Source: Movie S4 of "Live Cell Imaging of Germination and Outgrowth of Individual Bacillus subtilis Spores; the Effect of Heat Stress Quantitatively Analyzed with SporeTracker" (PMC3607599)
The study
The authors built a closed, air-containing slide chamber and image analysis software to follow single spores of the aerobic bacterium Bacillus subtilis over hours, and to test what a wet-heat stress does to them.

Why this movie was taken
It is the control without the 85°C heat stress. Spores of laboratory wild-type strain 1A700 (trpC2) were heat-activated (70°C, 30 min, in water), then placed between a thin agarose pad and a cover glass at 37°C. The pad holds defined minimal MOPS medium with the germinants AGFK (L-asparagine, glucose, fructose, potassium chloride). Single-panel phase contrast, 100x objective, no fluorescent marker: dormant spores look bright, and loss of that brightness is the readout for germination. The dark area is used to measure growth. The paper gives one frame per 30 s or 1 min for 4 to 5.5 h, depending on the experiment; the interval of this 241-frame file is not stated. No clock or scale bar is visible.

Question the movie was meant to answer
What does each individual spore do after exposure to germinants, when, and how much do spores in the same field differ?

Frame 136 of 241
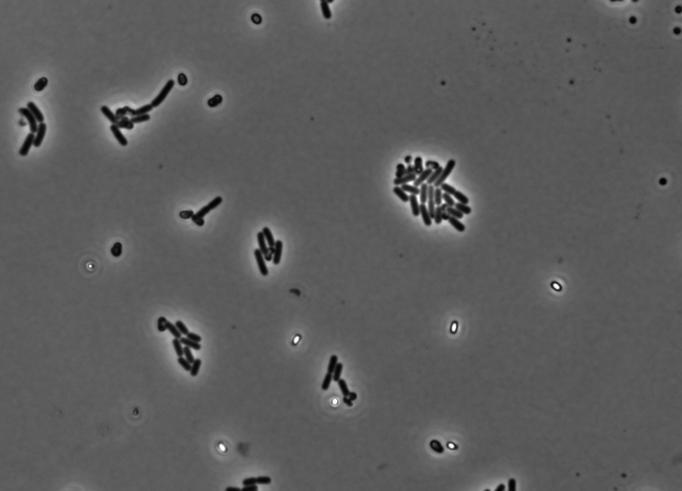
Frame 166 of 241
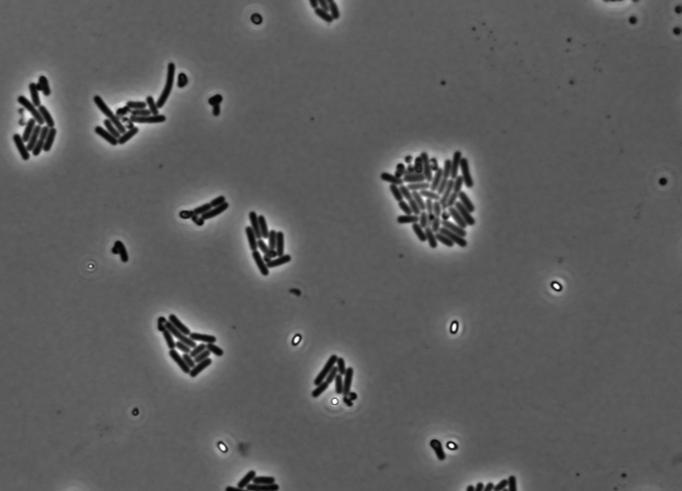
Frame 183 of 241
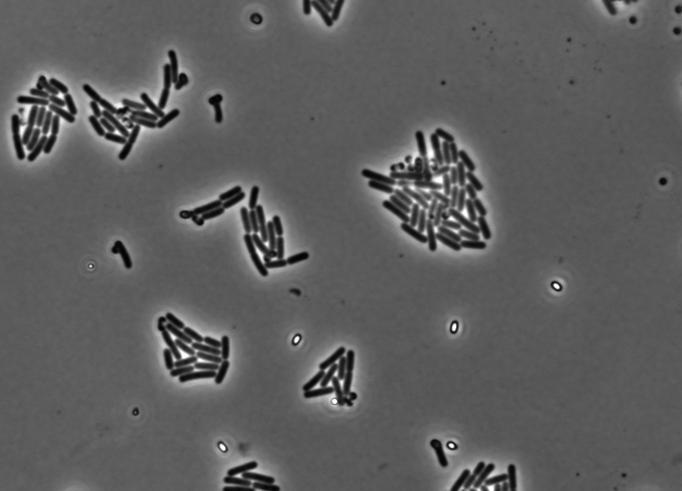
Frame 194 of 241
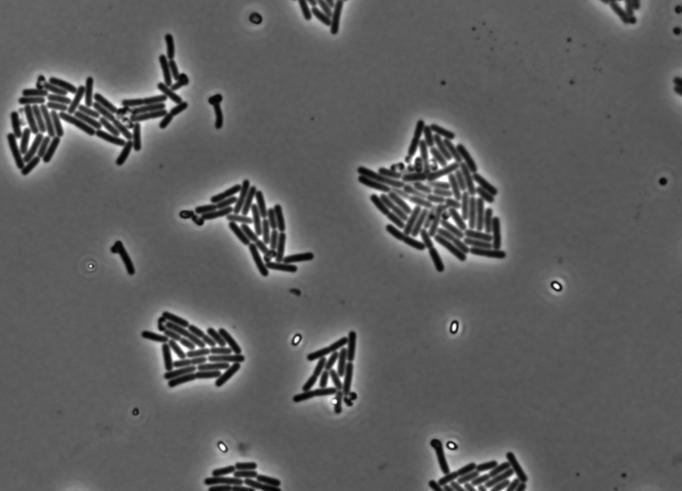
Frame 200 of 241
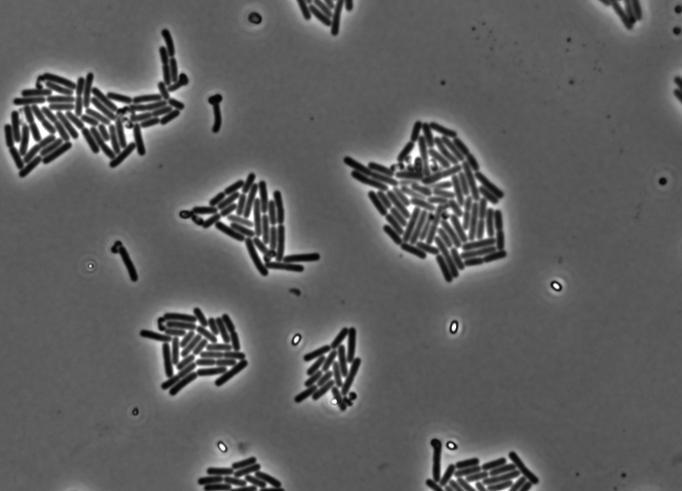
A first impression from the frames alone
Shared growth acceleration, with late rods as an internal test of its cause. The notes measured dark-area doubling slowing from none of the early lineages but shortening from 40-50 frames at 110-140 to 22-25 by 180-200. Rods that emerge only after about 150 separate the two main explanations: adaptation should follow lineage age, while changed temperature, oxygen or frame interval should follow movie time. By eye, the left-of-centre rod lengthens severalfold between about 172 and 217, so it does not clearly repeat the older lineages' slow phase. That tentatively favours a shared factor, but its retained coat and rough outline prevent a firm rate.

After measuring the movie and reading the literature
Colony growth dips and recovers; cause unresolved
The apparent speed-up of young spore colonies is, in four of five, a recovery from a mid-movie dip after a fast start, and the few late-emerging rods cannot tell whether the cause is colony age or something shared by the whole field.

What is missing comes first. Telling a shared cause from lineage age needs late rods that behave unambiguously, repeats in other fields, and timestamps. There are three usable late rods, no repeat in 0 of 2 other movies (neither a full test), and no metadata.

Five of five early lineages do grow faster at the end of their track than in their slowest mid-movie window. The rise is smaller than claimed: doubling goes from about 40-58 frames to 25-33 in most, and only E2 reaches 25. Only E2 and E3 stay isolated long enough to test frames 190-214.

The shape matters more. A spore leaves a dark coat that is counted as cell. Removing about its measured area (105 px2 in E2) shows that four of five early lineages began fast, dipped around frames 110-150 and recovered. The coat hides the fast start but does not produce the dip: the late-to-slow ratio falls only from 1.76 to 1.57 in E1, 2.07 to 1.92 in E2 and 1.63 to 1.37 in E3. E4 speaks against a general dip, rising steadily. By-eye lengths in E2 and E3 show a dip at 130-150 only and disagree with area at 112-130.

The late rods do not separate the causes. The first reader expected age-driven adaptation to make them repeat an early slow phase, but most early rods had no slow start to repeat. By tip distance, two of three late rods speed up by about frame 190, as E2 does, which a shared cause would allow; LC stays flat to 185. Yet three of three took longer to grow from 12 to 24 px (28-35 frames) than three of three early rods (16-24), which a simple shared boost would not predict. The margin is narrow, and by area the late rods look slow or normal depending on the coat value chosen. So the tentative shared-factor argument is not supported, while a shared factor itself is not excluded.

Figure 4 shows this field in minutes, and panels C-F match frames near 60, 90, 118 and 147-148 by eye, giving about 2.0-2.05 min per frame. No clock break is seen to 148; later frames are unverified. Recovered doubling is then about 51-67 min, the ordinary value in Table 2.

The paper gives one generation time per lineage, and Figures 2-7, including Figure 6, show no rate against time. Seen: a dip in 4 of 5. Untested: why.

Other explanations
Shared change in movie time (temperature, oxygen, medium), about 30%, raised. For: 4 of 5 early lineages dip at 110-150 and recover together, and 2 of 3 late rods speed up by about 190, like E2. Against: E3 is level from 150; LC flat to 185; 3 of 3 late rods elongate from 12 to 24 px more slowly than 3 of 3 early ones (narrow between E5, 24 frames, and LC, 28; E5 was curled).
Age-dependent adaptation (first slow, then fast), about 15%. For: E4, LA and LB. Against: 4 of 5 early lineages start fast.
Late rods slow at first is itself coat-dependent: with 55 px2 removed LA and LB grow .026 and .024 at 150-170, with 80 px2 .032 and .030, with 105 px2 .043 and .042, equal to or above the early lineages then (.027-.034). So area cannot decide this; tip distance can, with 3 rods.
Changed frame interval, about 5%: figure-matched clock is steady to frame 148, unverified after.
Segmentation of packed cells as the whole effect, about 10%: widths fall from 6.6 to 5.2 px in E2, which lowers rather than raises late unfilled area; filled contours overstate it.

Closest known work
PMC3607599 (opened): nearest; same field and area method, single generation time. PMC6002552 (opened, passages only): SporeTrackerX, burst and generation time as medians; no time-varying rate in those passages. PMC5754360 (opened, passages only): early- and late-formed B. subtilis spores differ in revival frequency; not elongation rate. Left as new: only a field-level dip and recovery in 4 of 5 lineages, cause unknown. Searches found no direct report, but match only titles and abstracts.

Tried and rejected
My first report said that most of the slow phase was coat bookkeeping; the same numbers show the coat explains only a minority of the late/slow ratio (about 15-43% of the excess above 1 in three lineages), so this is withdrawn. Also withdrawn: that late rods were clearly slower by area, which depends on the coat value. Misplaced seeds and ridge or skeleton lengths were discarded. LD merged and LC was lost at 185. S5 and S3 were not coat-corrected (S3 has no coats), and the S5 clock was not fixed. By-eye lengths were not repeated blind.

